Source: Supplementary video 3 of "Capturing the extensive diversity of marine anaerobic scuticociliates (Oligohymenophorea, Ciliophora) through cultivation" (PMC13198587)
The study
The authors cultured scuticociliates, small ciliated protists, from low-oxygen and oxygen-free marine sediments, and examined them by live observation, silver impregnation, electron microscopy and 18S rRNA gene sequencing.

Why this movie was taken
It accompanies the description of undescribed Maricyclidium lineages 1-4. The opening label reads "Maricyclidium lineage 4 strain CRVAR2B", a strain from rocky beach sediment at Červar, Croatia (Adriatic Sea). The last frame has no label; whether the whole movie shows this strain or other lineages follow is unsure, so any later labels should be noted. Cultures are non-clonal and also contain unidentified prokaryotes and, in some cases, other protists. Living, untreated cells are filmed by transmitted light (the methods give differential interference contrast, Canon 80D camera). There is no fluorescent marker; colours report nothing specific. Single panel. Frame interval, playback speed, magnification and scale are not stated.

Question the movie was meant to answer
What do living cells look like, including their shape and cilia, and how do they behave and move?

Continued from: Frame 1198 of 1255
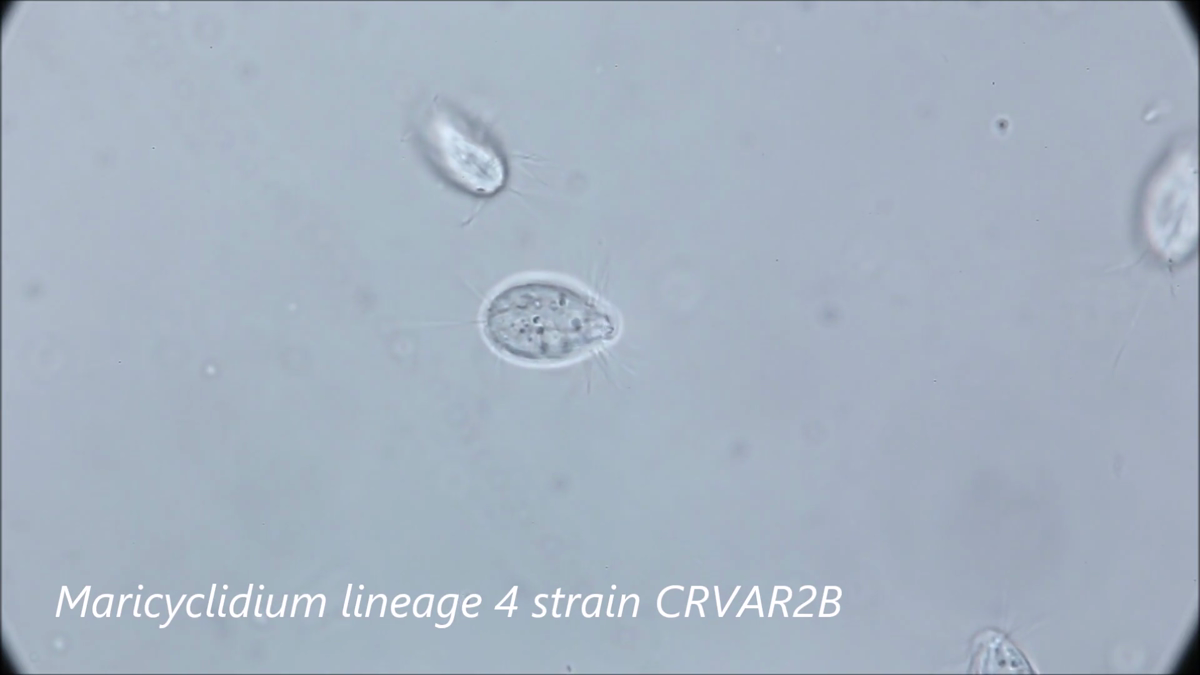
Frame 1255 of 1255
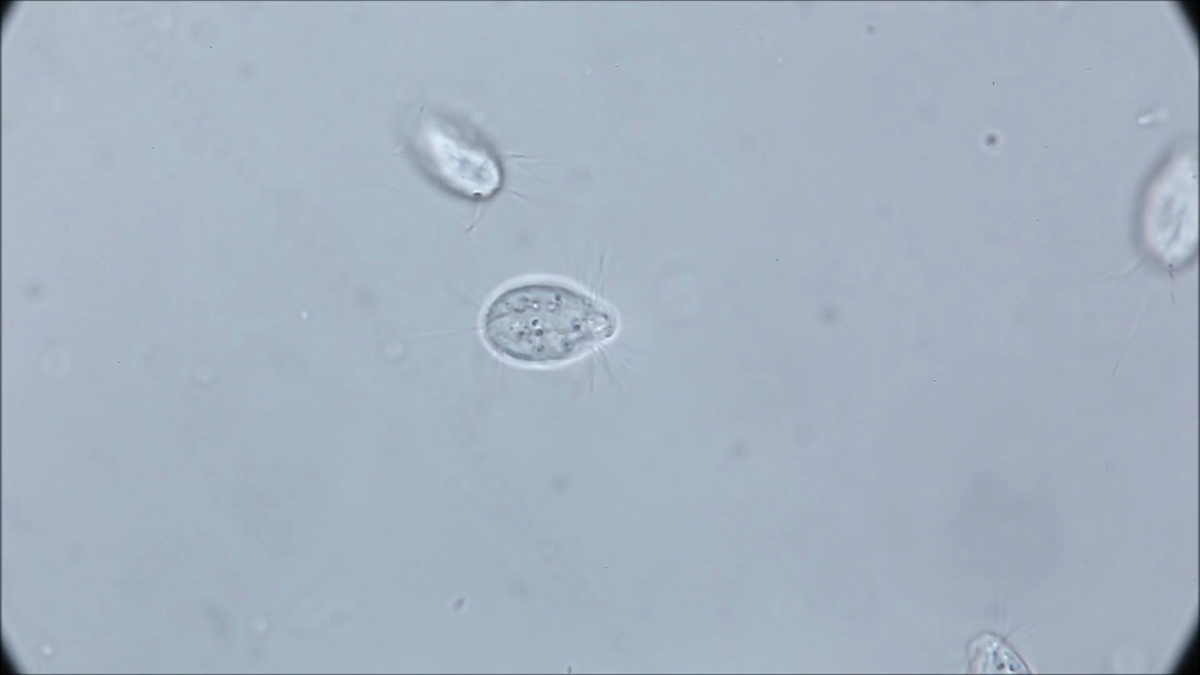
The *Maricyclidium* cells end the movie still in place, with the oval cell's mouth still active: the narrow tip and mouth side keep changing from view to view, while stiff cilia around them stay outstretched. The oval cell turns another three or four degrees and its slender neighbour about six, both continuing in the same sense, which again suits a shared water movement better than steering. The main granules keep a recognisable pattern, with small differences that a slight roll or focus change could explain. That argues against obvious cytoplasmic streaming.

The cells continue unchanged as the label disappears, so the last frame still shows lineage 4, with no later lineage label seen. Across both fields, this movie documents cells that rest with somatic cilia spread while the paroral membrane beats repeatedly in several of them, and is held out almost still in one. No dart is seen, so it does not establish how these cells swim. The beat makes filter feeding likely, but neither a feeding current nor capture is resolved.

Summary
*Maricyclidium* cells spend this whole movie in place, with somatic cilia stiff and outstretched and a caudal cilium trailing from the rounded posterior end, while their oral cilia stay active. In related cyclidiids, oral membranelles draw water toward the mouth while the paroral membrane sieves out bacteria, so this is probably filter feeding.

In the first field (frames 1 to about 607), cells around detritus shift only as the field is moved. The cell beneath the detritus beats its paroral membrane from about frame 82 to 589: a dotted arc collapses to a short dark line and spreads again within a few frames, again and again. The cell beyond the clump does the same. Smaller protists swim past without provoking a dart.

The second field (about frame 609 onward) shows the same rest in open water. The oval cell's membrane beats clearly at frames 631–709, 778–820 and 910–937, and its mouth region stays active to the end, while the central cell holds its membrane out almost still (637–709). The oval cell and its slender neighbour turn slowly together after frame 880. No feeding current or prey capture is resolved.

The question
The movie answers the question partly. Shape and cilia are clear: living cells range from slender to broadly oval, with a narrow anterior end, a rounded posterior end, refractile granules and sparse stiff cilia. The paroral membrane shows best at frames 373, 589, 712 and 811, and the long caudal filament at frames 391, 589 and 1255.

Behaviour is answered for rest and feeding posture: bodies stay still while oral cilia beat. None swims, so speed, path and darting remain unknown. Confinement on the slide could contribute, although cells of *Maricyclidium commune* in a companion movie of this study move about readily. The sampled frames and unstated frame rate do not give a beat frequency. Only the lineage 4 label appears; it is absent at frame 1255, but the same cells continue, so no other lineage is shown.

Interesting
1. The paroral membrane repeatedly collapses and re-spreads while body, detritus and stiff cilia stay sharp and still (for example 361–382 and 802–820). The cells can therefore drive their oral cilia while somatic cilia rest. I am confident of the movement, but not whether it pumps water, clears the sieve or passes bacteria to the mouth. High-speed imaging with fluorescent bacteria or beads would test it.

2. In the same frames (637–709), one cell's membrane beats while another holds its own nearly still. These may be two phases of feeding, or one cell may be less active. I am confident of the difference but not of its cause. Following single cells for longer, with and without added bacteria, would show whether cells switch between the two.

3. Resting cells neither dart nor stop beating when smaller protists pass close by; one slides past the cell beneath the detritus at frames 538–550. They may have a high escape threshold, but the swimmers may pass at other depths. Controlled touch and flow pulses, in anoxic and oxygen-exposed chambers, would test this.

4. The oval cell and its slender neighbour each turn about 15 degrees or more in the same sense from frame 880 to the end, drawing closer by about a fifth of a cell length. A shared local flow, perhaps their own feeding currents, is more likely than tethering by a caudal cilium. My confidence in the cause is low; bead tracking around paired and single cells would separate these.

